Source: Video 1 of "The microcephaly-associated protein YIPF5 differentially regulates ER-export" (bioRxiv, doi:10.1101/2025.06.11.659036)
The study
The authors ask what YIPF5, a small membrane protein of the endoplasmic reticulum (ER) and early secretory pathway, does in the export of proteins from the ER. They compare normal human MCF10A cells with MCF10A cells in which YIPF5 was knocked out by CRISPR-Cas9. One protein they follow is SURF4, a receptor that carries a subset of cargo proteins from the ER towards the Golgi.

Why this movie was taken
It compares SURF4 in living cells with and without YIPF5. Cells stably express GFP-SURF4 (green, the only channel), so green shows where SURF4 is. Two panels side by side: wild type (WT) on the left, YIPF5 knockout (YIPF5-KO) on the right. Airyscan super-resolution live imaging, 517 ms per frame; the clock at top left runs from 0 to about 51 s. Scale bar 2 µm, bottom right. The white arrowheads in the right panel and the heading above the panels were added by the authors.

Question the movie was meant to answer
Does the distribution, shape or movement of GFP-SURF4-labelled structures differ between WT and YIPF5-KO cells, and if so how?

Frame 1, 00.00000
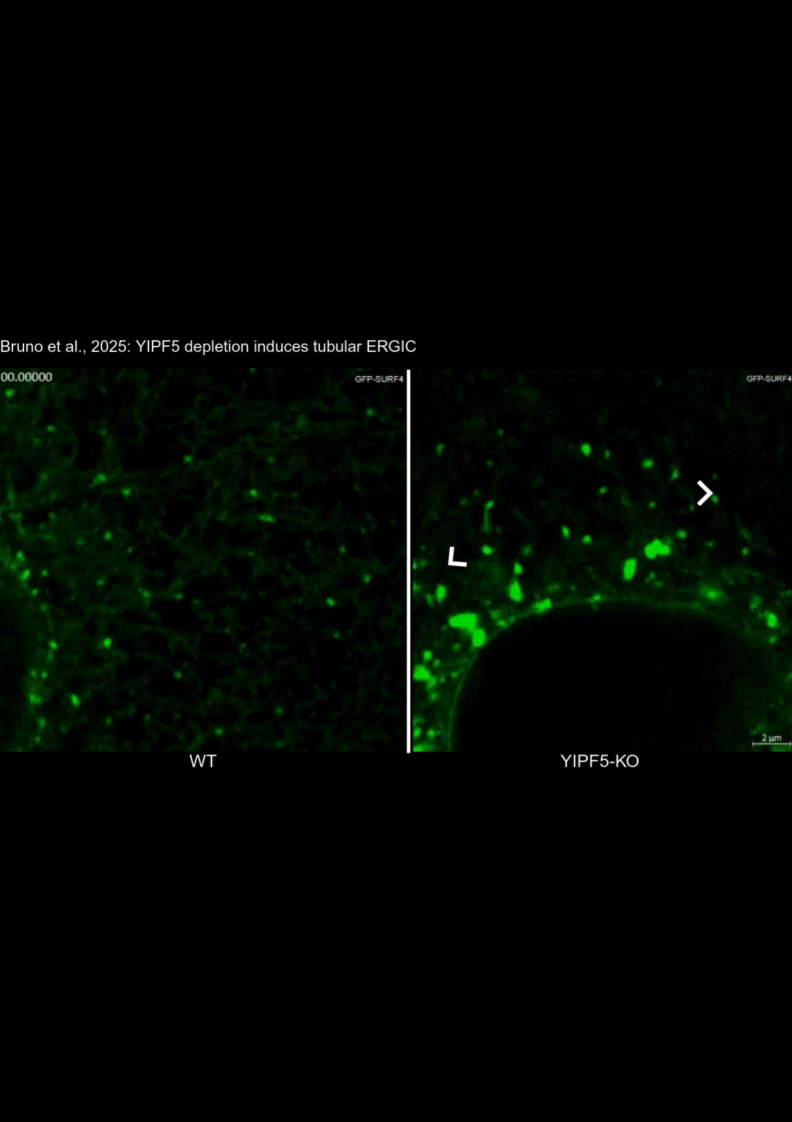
SURF4 is a cargo receptor that cycles through the early secretory pathway. In other work it binds cargo in the ER lumen, leaves through COPII-marked ER exit sites, and returns in COPI carriers; it also marks a tubular part of the ER-Golgi intermediate compartment (ERGIC) in cells that have YIPF5 [PMC13601593]. Its steady-state distribution therefore reports the balance between export and retrieval, and the experiment asks whether losing YIPF5 shifts that balance or reshapes the compartments SURF4 passes through.

In the WT cell, much of the GFP-SURF4 sits in the ER, drawn as a fine network through the cytoplasm, with small puncta scattered over it that are probably exit sites and ERGIC elements. In the knockout cell, SURF4 is concentrated in swollen bodies, some over 1 µm across and clustered near the nucleus, along with smaller puncta further out. The ER network is only about a third as bright as in WT, although the nuclear envelope, which is continuous with the ER, still carries a thin rim of SURF4. One structure is already drawn out into a tubule about 1.6 µm long. The bodies could be post-ER membranes in which SURF4 builds up, perhaps because retrieval or carrier scission is impaired. They could also be stacked ER: depleting Yip1A (YIPF5) in HeLa cells folds the ER into micrometre-sized whorls [PMC3544793], and no marker here separates the two. Display scaling and the different regions shown, mostly peripheral cytoplasm in WT, could exaggerate the contrast. One frame cannot show movement.

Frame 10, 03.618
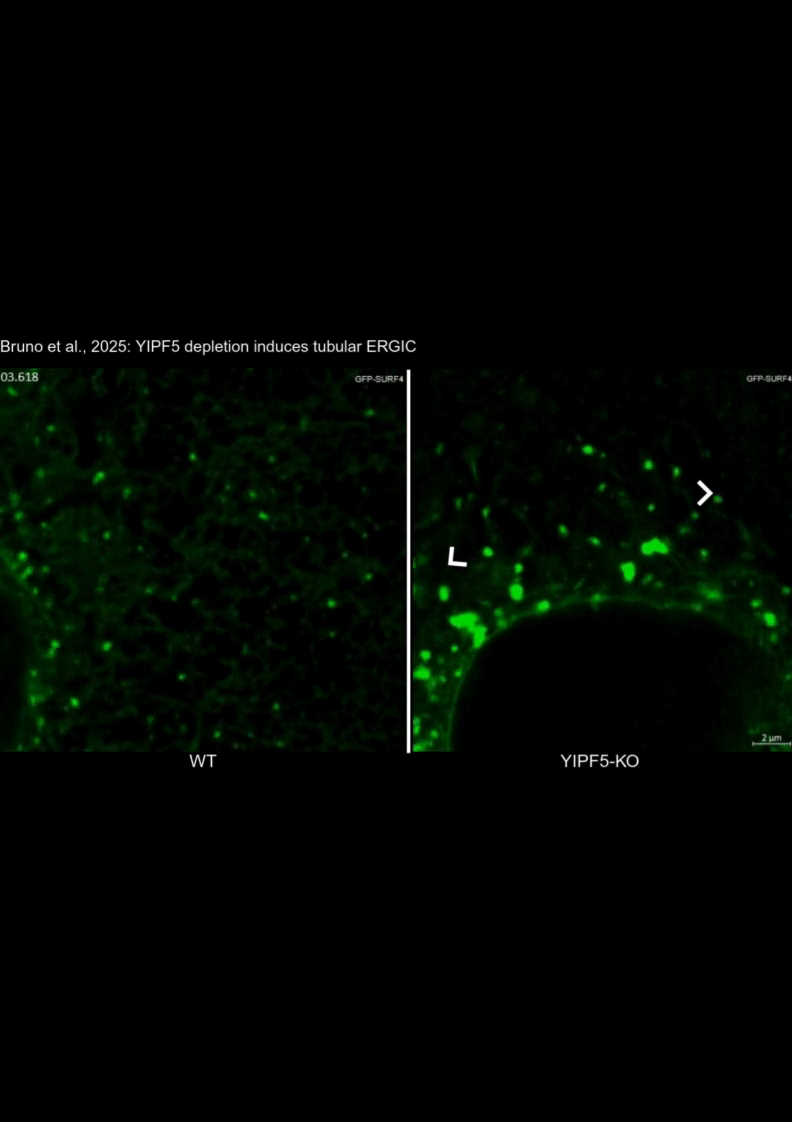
In the knockout cell, the SURF4 membranes split into two behaviours: swollen bodies that stay put and thin tubules that remodel within seconds. The tubule seen at the start thins and shortens over about 3.6 s, leaving a compact punctum with barely any tail. A second, fainter tubule roughly 1 µm long appears further from the nucleus by about 2.6 s, although it may have moved into focus rather than grown there. Such fast turnover would fit motors pulling membrane along microtubules, with the tubule then recoiling or breaking, but neither motors nor scission can be seen here.

Near the nucleus, one large body becomes rounder while the neck to its small bud thins; a faint link remains, so this is not clear fission. The other large bodies barely move, as expected of a persistent reservoir. In the WT cell, the ER network shifts subtly and most puncta stay close to their starting positions, with no comparable tubules evident.

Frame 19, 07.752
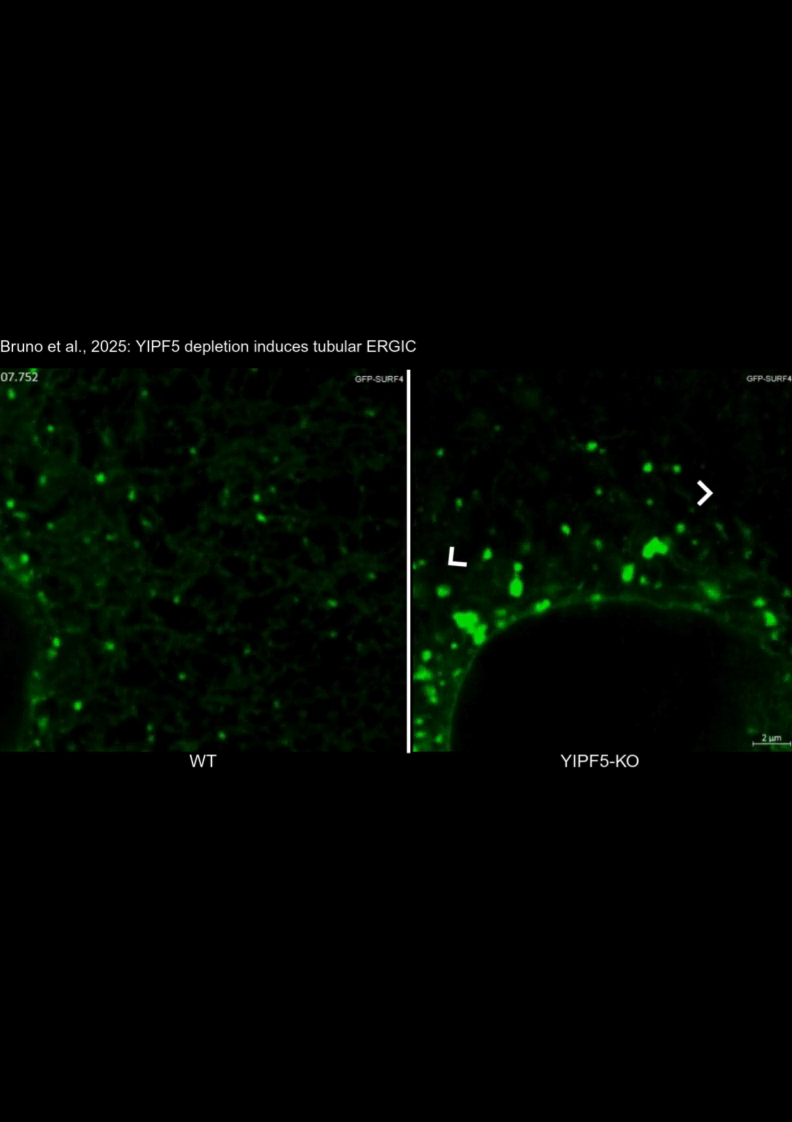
In the knockout cell, the fine SURF4 membranes keep turning over while the large bodies only deform. The outlying tubule gathers abruptly into a compact bright punctum at 4.7 s, is stretched into a short rod nearer the nucleus by 5.2 s, then fades and is gone by 6.2 s. Recoil of the tubule into a blob that is pulled out again would explain the sequence, though movement through the focal plane could contribute. Above the left arrowhead, the punctum left by the first tubule stretches and shifts about 0.6 µm toward the nucleus in roughly half a second, then can no longer be followed. That speed, a little over 1 µm/s, would fit dynein-driven transport along a microtubule, though a single step cannot prove it.

The swollen body with the small bud becomes pear-shaped, tapering into the neck, as the two draw slightly closer and the neck brightens. This weakens the case for fission and suggests a persistent tether. A large neighbouring body changes its lobed outline without clearly shedding a piece, as a soft, slowly exchanging reservoir might.

In the WT cell, puncta flicker and shift slightly over a remodelling ER network, still without comparable swelling or tubules.

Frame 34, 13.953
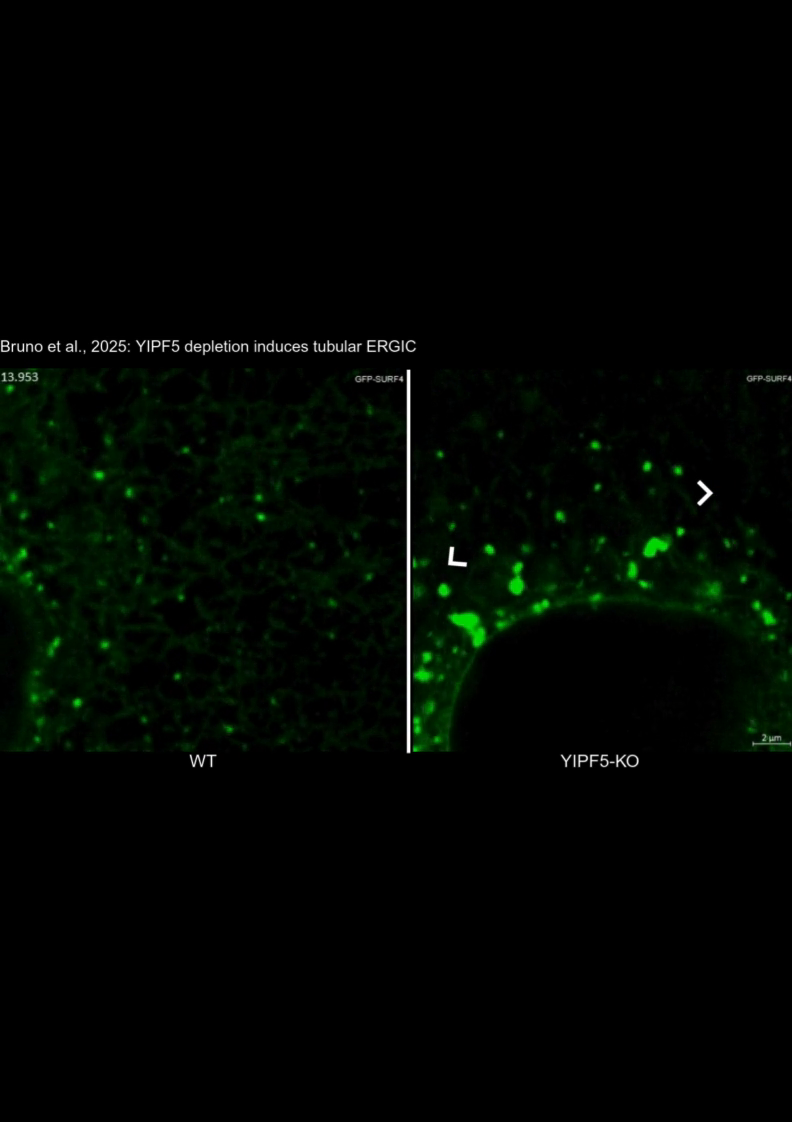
In the knockout cell, the large SURF4 bodies behave as deformable compartments that are being pulled and reshaped, while smaller elements still move in bursts. The big lobed body beside the nucleus draws one end into a blunt point by about 10 s and keeps that wedge shape, suggesting sustained local tension rather than a brief pull. The tethered body rounds up again but keeps its bud, further supporting a stable link.

Nearby, an oval body narrows as two adjacent puncta come together into a short element; membrane exchange or a change of focus could explain this. Above the left arrowhead, a punctum that had stayed put stretches and dims near 13 s, and probably the same element reappears about 1.3 µm closer to the nucleus a second later, again compatible with motor-driven transport.

No new long tubule is clear here, so tubulation seems episodic. In the WT cell, the ER meshwork rearranges around small, mostly locally confined puncta.

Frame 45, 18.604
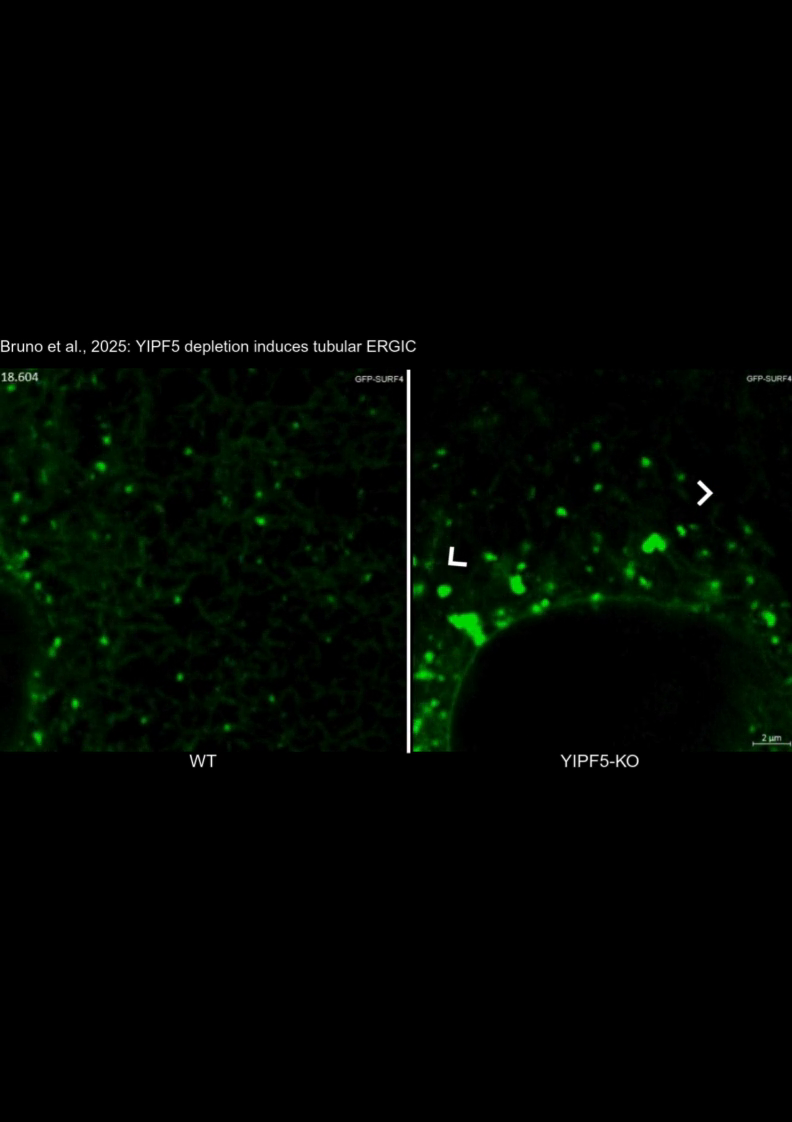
In the knockout cell, SURF4 membranes begin to pull in new directions. The tethered body, compact and aligned with its bud until about 16 s, draws out a blunt corner toward the left arrowhead by 18 s. Its bud meanwhile shrinks, dims and shifts slightly to the other side, and the neck dims without falling to the level of the surrounding cytoplasm. Membrane may be draining from the bud or being pulled elsewhere, but the link does not clearly break.

The punctum near the left arrowhead stretches from about 17 s into a short element with a faint tail toward this body. A thin tubule could be forming between them, but no continuous connection is resolved. Near the right arrowhead, an outlying punctum dims gradually by about a third from 15 s onward but stays in place, as slow loss of SURF4 or a small change of depth could produce.

The large lobed body contracts into a two-lobed shape, and the wedge-shaped body persists, still consistent with slowly changing reservoirs. In the WT cell, puncta make only small shifts over the remodelling ER, without comparable deformation.

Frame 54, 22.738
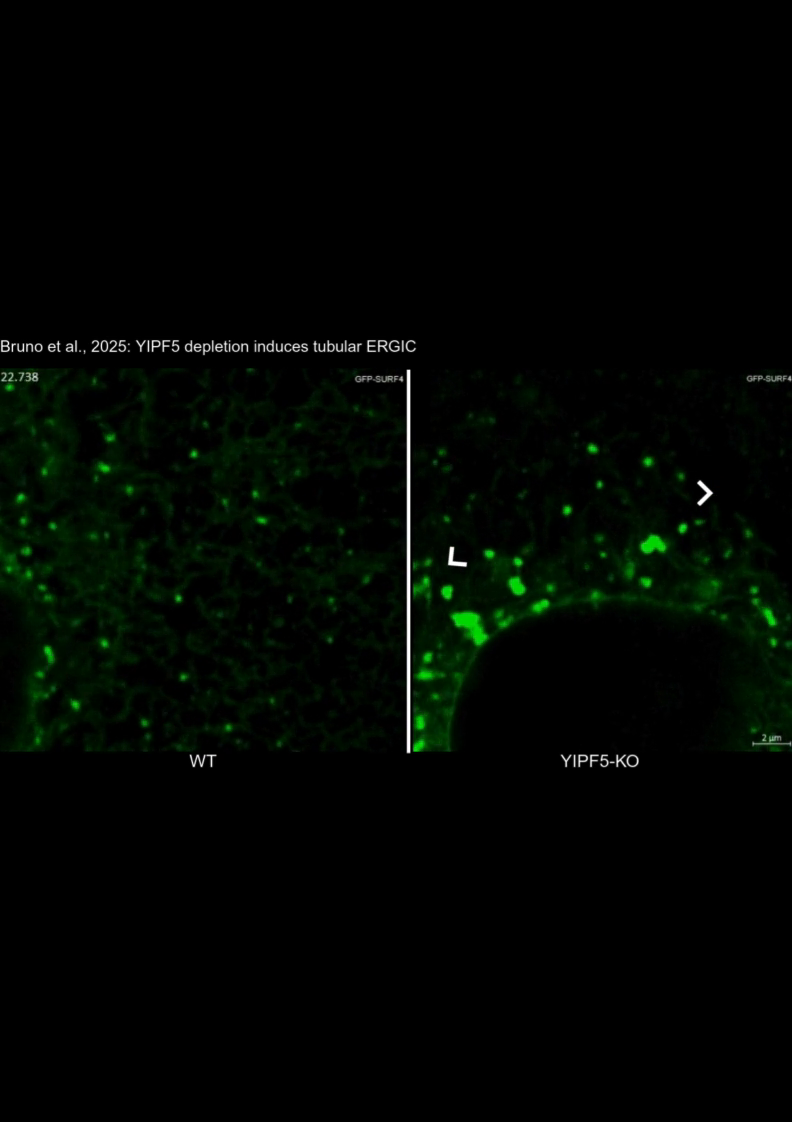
In the knockout cell, SURF4 membrane enters another short burst of tubulation. Just beyond the left arrowhead, a thin tubule grows out of a group of puncta from about 19.1 s, its tip moving roughly 1 µm toward the nuclear side by 20.2 s. It is just over 2 µm long around 20.2-21.2 s, and by 22.7 s much of its SURF4 has gathered into a bright short element with a faint tail. Stepwise growth at about 1 µm/s fits a motor-drawn tubule that then recoils, and makes simple tilting into focus less likely, though no motor is labelled.

The tethered body loses its drawn-out corner, while the nearby punctum becomes compact again, so no tubule formed between them. Its bud moves slightly outward and a faint neck still joins the two. The round body below the left arrowhead becomes slightly two-lobed, while the wedge-shaped reservoir hardly changes.

In the WT cell, a small perinuclear SURF4 element stretches only slightly and repeatedly, between about 0.45 and 0.6 µm, near the size of the other puncta. No long tubule or swelling is evident there.

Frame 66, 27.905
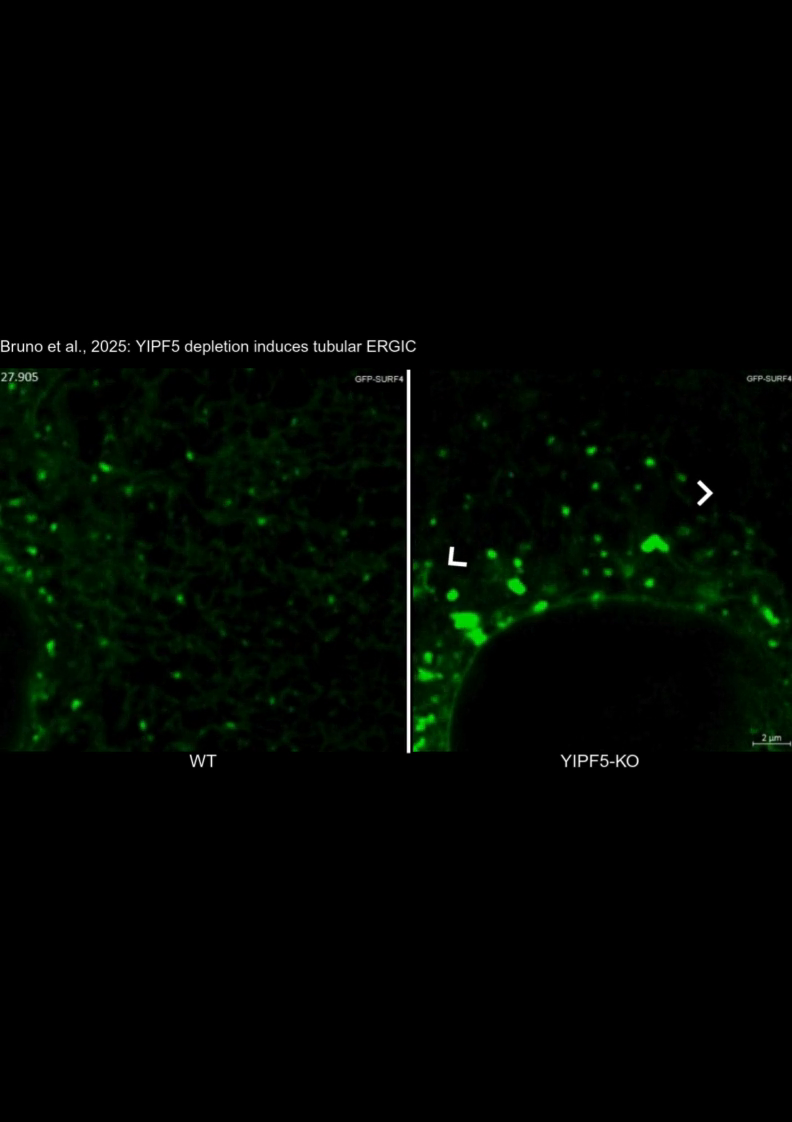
In the knockout cell, SURF4 membranes are in a quieter phase: no new long tubule is clear, while reservoirs keep reshaping. The wedge-shaped body beside the nucleus becomes a blocky upper part and a smaller lower lobe joined at a narrower waist. This could be the start of division, but the parts stay joined, and two closely pressed compartments would look similar. The tethered body keeps its bud, with a faint link still visible, so the connection seems to outlast the nearby tubules.

The round body below the left arrowhead elongates around 25.8 s, then rounds up again after a small shift, as a soft membrane under brief tension might. Near the right arrowhead, a bright punctum persists to about 27.4 s, then spreads into a dim blur in half a second at nearly the same place, which fits a change of depth better than transport away.

In the WT cell, the perinuclear element keeps fluctuating slightly in length, up to about 0.65 µm; other puncta mostly stay local over the shifting ER.

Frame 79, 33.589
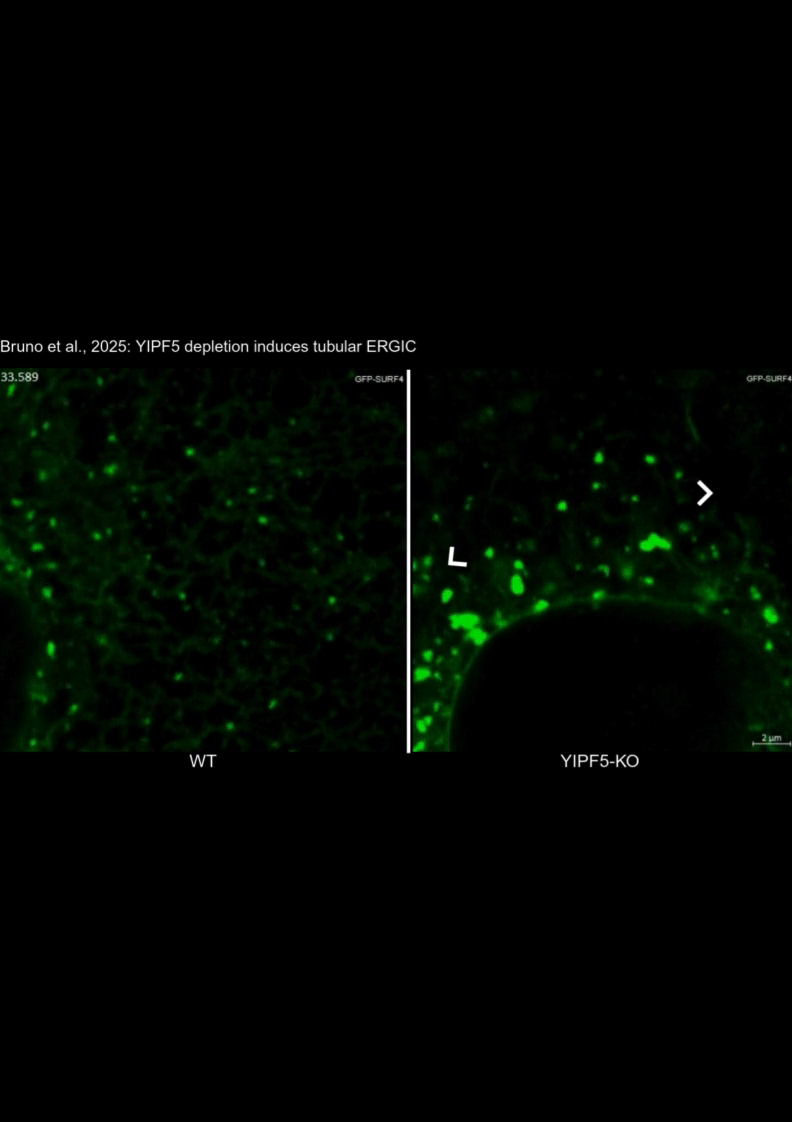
In the knockout cell, the quiet phase ends as thin SURF4 membrane enters from the outer cytoplasm. A faint, slightly blurred tubule comes into view at the edge of the field beyond the right arrowhead at 29.5-30.0 s. Its tip hesitates and draws back about 0.4 µm by 32.5 s, then advances about 1 µm by 33.6 s, when the tubule is sharper and gently curved. A halting start followed by steady advance would fit engagement with a motor on a microtubule, but the tubule's origin lies outside the field.

Between the tethered and lobed bodies, separate puncta give way to a short, curved element from about 31.5 s, through membrane joining, stretching or reorientation. The tethered body swings into line with its bud and elongates toward it, the two still closely apposed, as expected if they are linked. The lobed body flattens and spreads, while the waisted body by the nucleus stays joined, so the possible division has not progressed.

In the WT cell, puncta remain mostly local on a rearranging ER meshwork, without comparable tubules.

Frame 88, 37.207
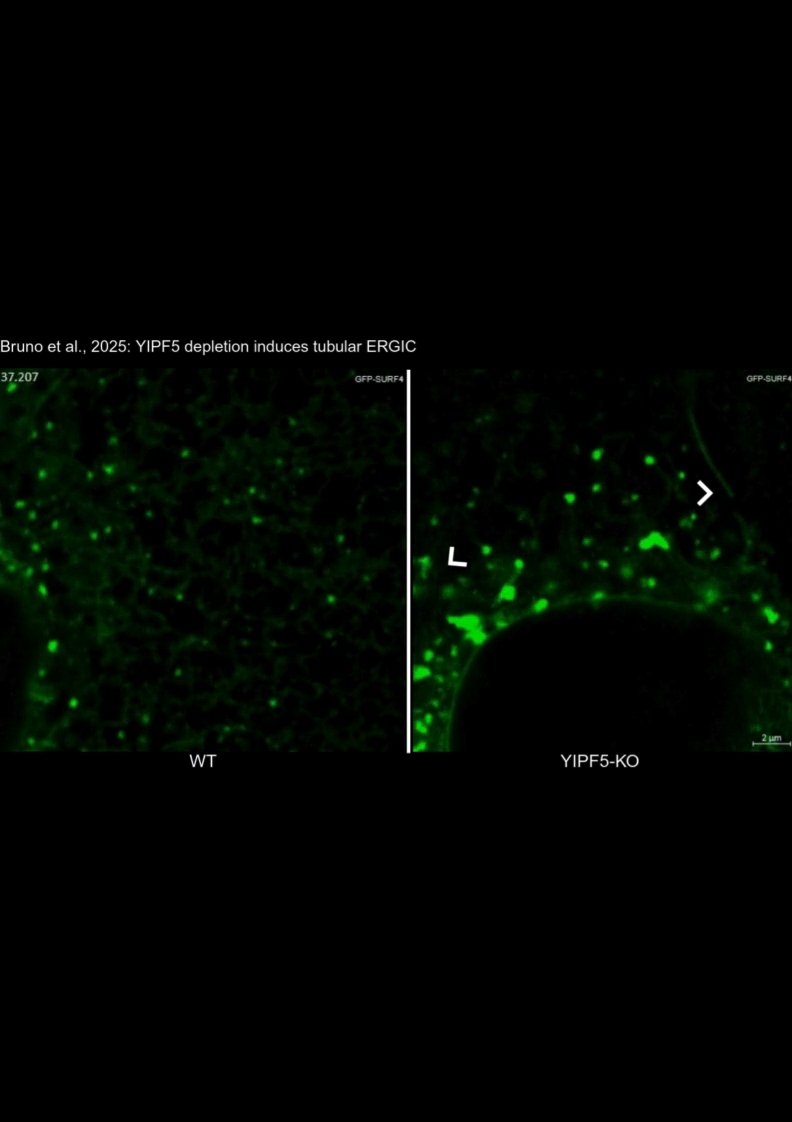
In the knockout cell, the outlying SURF4 tubule now runs steadily inward. Its tip advances about 3.4 µm in 3.6 s, past the right arrowhead and toward the nuclear side of the cell, and the part in view lengthens to roughly 6 µm. The far end is still at the edge of the field, so growth of a tubule cannot yet be told from sliding of a long one into view. Advance along one curved path makes simple tilting into focus unlikely. At about 0.9 µm/s it is nearly twice as fast as the roughly 0.5 µm/s reported for ER tubules sliding on microtubules [PMC7390636], and fits motor-driven transport, probably by dynein if the minus ends lie near the nucleus, although neither is labelled.

The tethered body moves about 0.6 µm further from its bud from 35 s, stretching the neck into a thin, continuous strand and, by the end, showing a faint tail on its opposite side. This strongly supports a real membrane link under tension, with no scission yet. The round body below the left arrowhead dims from about 35 s to a blur that stays in place, more like defocus than departure, while the curved element resolves back into puncta.

In the WT cell, puncta stay mostly local over the ER, without comparable tubules.

